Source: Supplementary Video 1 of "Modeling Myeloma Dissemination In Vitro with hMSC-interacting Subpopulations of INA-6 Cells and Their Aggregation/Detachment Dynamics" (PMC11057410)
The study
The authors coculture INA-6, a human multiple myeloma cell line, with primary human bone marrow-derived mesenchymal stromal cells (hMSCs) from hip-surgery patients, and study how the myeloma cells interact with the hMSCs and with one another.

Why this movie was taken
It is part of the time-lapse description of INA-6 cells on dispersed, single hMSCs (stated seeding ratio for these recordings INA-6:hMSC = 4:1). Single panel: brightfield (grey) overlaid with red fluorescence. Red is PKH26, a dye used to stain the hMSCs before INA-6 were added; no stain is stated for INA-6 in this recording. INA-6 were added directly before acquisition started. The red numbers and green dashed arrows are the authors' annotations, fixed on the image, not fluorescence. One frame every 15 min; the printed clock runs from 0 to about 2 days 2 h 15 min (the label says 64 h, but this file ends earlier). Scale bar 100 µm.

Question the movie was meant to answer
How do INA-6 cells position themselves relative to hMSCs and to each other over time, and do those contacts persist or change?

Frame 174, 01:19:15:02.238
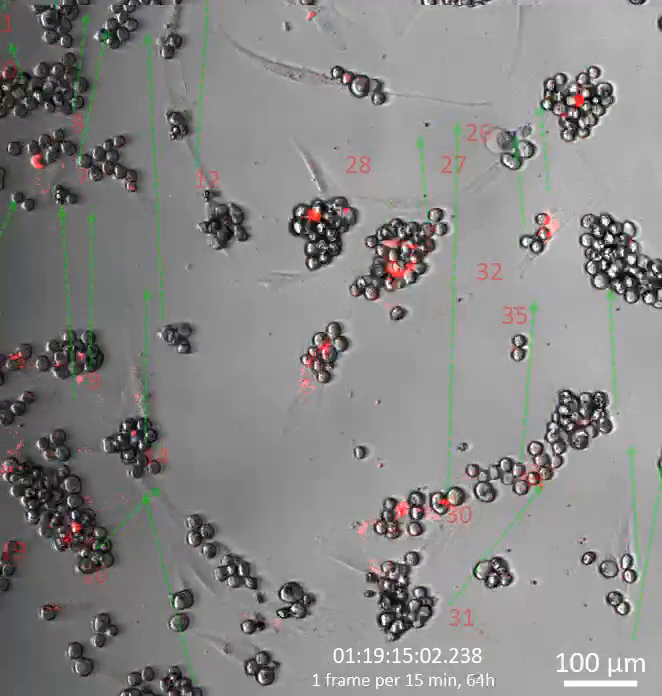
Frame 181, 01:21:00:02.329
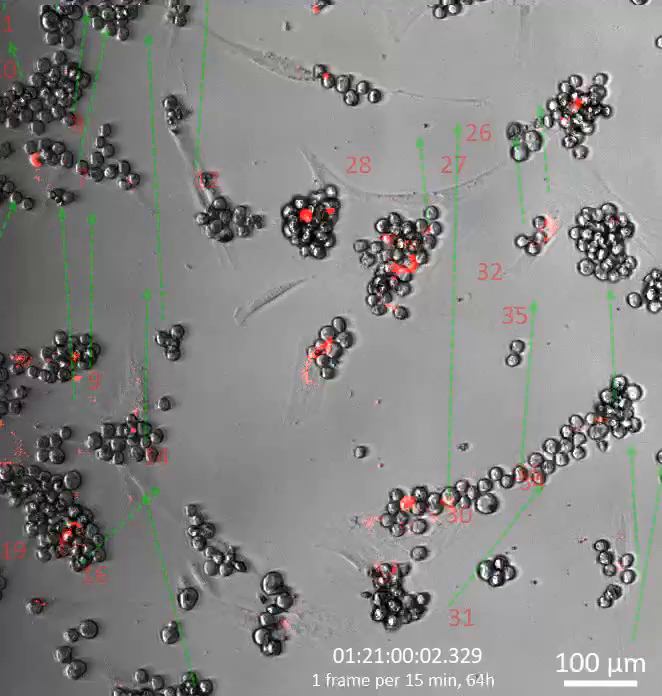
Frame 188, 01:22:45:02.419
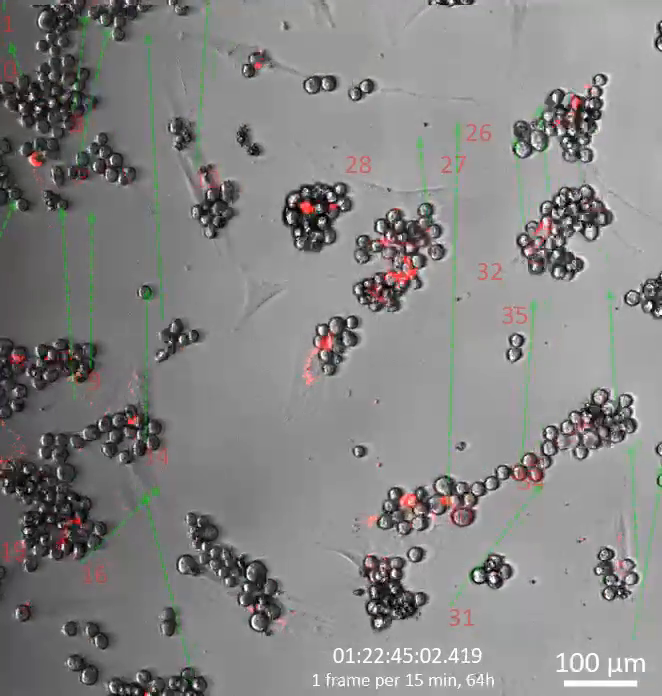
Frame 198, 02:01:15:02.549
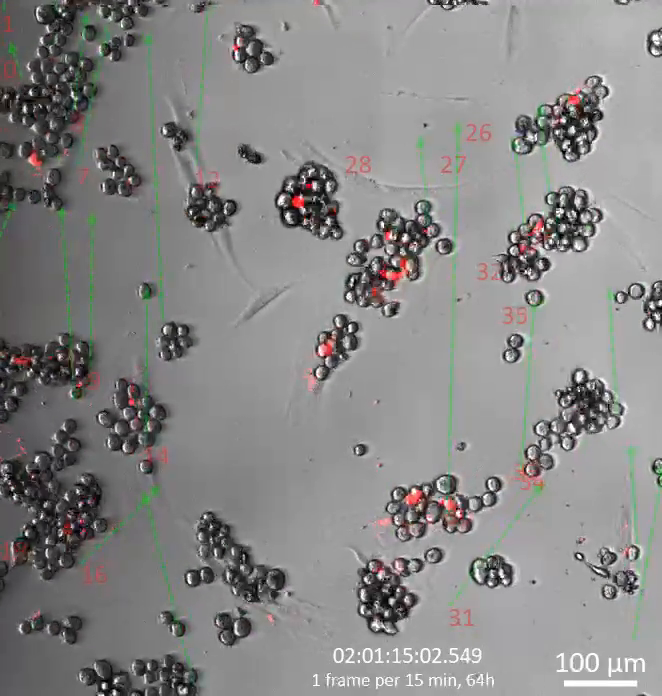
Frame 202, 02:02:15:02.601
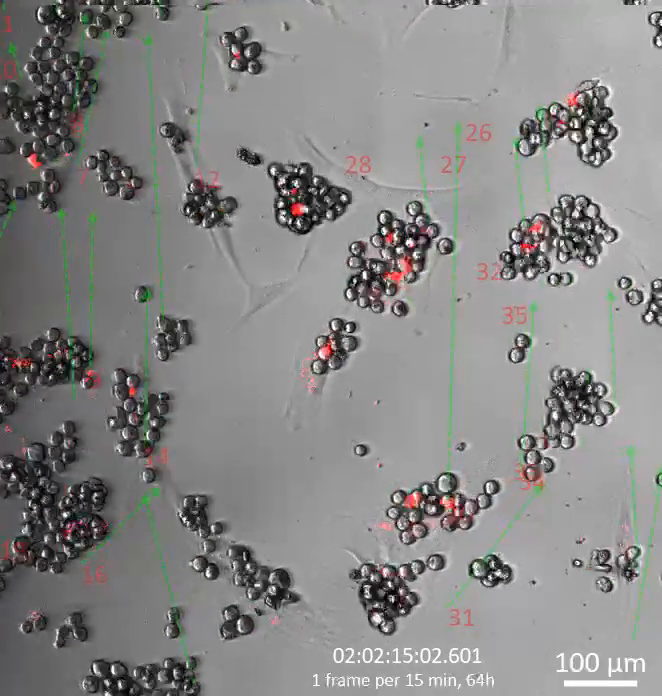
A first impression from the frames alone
A length of hMSC process stays in place after the hMSC and its tumour cells have left. Seen: a thin, nearly straight line extends beyond the trailing INA-6 pairs at frames 184-190. It is still visible in nearly the same place, shorter or fainter, at frames 196, 198 and 202, when the pairs are already packed against the hMSC body more than 100 µm away. This complicates the notes' explanation that the whole trailing process retracted with its pairs. Inference: the process may have snapped or thinned between the pairs and its far end, so that the near part recoiled with its cargo and left an abandoned fibre. Migrating cells are known to leave retraction fibres and membrane tracks. In this niche model, such remnants could act as guidance or adhesion tracks for myeloma cells.

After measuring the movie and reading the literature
Migrating stromal cell leaves a thread behind
In one clear event, a bone-marrow stromal cell carrying tumour cells moved away but left about 90–160 µm of its thin trailing arm on the dish, where it beaded and broke up over nearly three hours, as is already known for such cells.

What cannot be tested here comes first. There is no stain to say whether the thread is membrane or matrix, frames are 15 min apart so a snap cannot be resolved, and the file ends before any tumour cell reaches the thread. Everything below rests on one event.

An isolated stromal cell in the upper middle of the field spreads between about frames 115 and 145 and extends a long thin arm to the right, with a few INA-6 riding near its base. The body later moves left and its tumour cells go with it, but the outer arm does not. A kymograph shows empty ground before the cell arrives, then a line whose far end stays near one place while the cells move off. The gap between cells and line is about 34 µm at frame 191, 130 µm at 194 and 200 µm at 202. The free piece is about 166 µm long at frame 193 and about 90 µm of solid core remains at the end, with kinks, beads and breaks. It lasts at least 2 h 45 min. It is not a compression ghost, since the line keeps being redrawn while background is copied.

The observation is therefore right, and an abandoned trailing arm, or retraction fibre, is the best reading. Three measurements limit it. The line shifts sideways by about 5 px. The quick gathering of tumour cells, about 70 µm between frames 193 and 194, follows the first visible gap, so recoil from a snap is not shown. Most important, a lasting thread is not the rule: of three arm withdrawals compared, one left it. Another, apparently by the same cell, left faint lines almost gone in about 1.5 hours, and a third left none seen. A second stromal process comes near the far end late on and may have tugged it, but the line predates that approach.

The three other movies have no comparable isolated stromal cells. The source paper does not discuss the thread in the text passages, Figures 1 and 2 or methods read.

The behaviour is ordinary. Human marrow stromal cells are reported to leave retraction fibres that bead and break down and that blood-forming cells interact with (PMC9926842). Tracks made by fibroblasts guide breast cancer cells, and mesenchymal stem cells make such tracks too (PMC10431708). What is left as new is only the myeloma passengers in a single event, with no shown consequence.

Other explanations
1. Compression ghost, about 2%: line pixels keep changing, new kinks, beads and gaps appear. 2. Scratch, debris or annotation, about 1%: absent before the hMSC laid it down. 3. Living process of a second hMSC, about 5%: a vertical process sits near x 510 above the far end with dots between at frames 192–194 and 199–202, but the line was the first cell's arm from about frames 120–145. Later contact or a tug by the second cell is not excluded and could explain the far-end kink. 4. Deposited matrix strand instead of membrane, about 7%: cannot be separated without a stain; a mixture is possible. 5. Whole-arm retraction: not what happened in event 1, although it is close to what events 2 and 3 show, so the comparison can give a negative.

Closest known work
Nearest: PMC9926842 (opened). Human bone-marrow MSCs leave retraction fibres on migration or membrane retraction; fibres carry swellings and break down over time, shown by live imaging; haematopoietic progenitors and KG-1a leukaemia cells interact with the migrasomes. Same: cell type, abandoned fibre, beading, breakdown. Differs: myeloma passengers; here no stain and lower resolution. Also PMC10431708 (opened): fibroblasts, and mesenchymal stem cells, deposit integrin-beta5 tracks that can last days, and breast cancer cells (MDA-MB-231) adhere to them. That paper tests the guidance idea; this movie does not. Searches for myeloma with such remnants returned no specific report in title or abstract. Left as new: only that myeloma cells were riding on the arm, in one event.

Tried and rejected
Compression ghost tested by changing pixels on and off the line. Stage drift tested with three debris spots. PKH26 on the remnant: none visible. Other movies: unsuitable. Two comparison withdrawals in this movie: neither left a lasting line. A third candidate, the upper-left process of the cell beside cluster 28 (frames 178–190), fades and is ambiguous because another process lies over it; not counted. Contact of INA-6 with the remnant: none seen in frames 194–202. Lower control rows in a check hit printed numbers and were discarded.

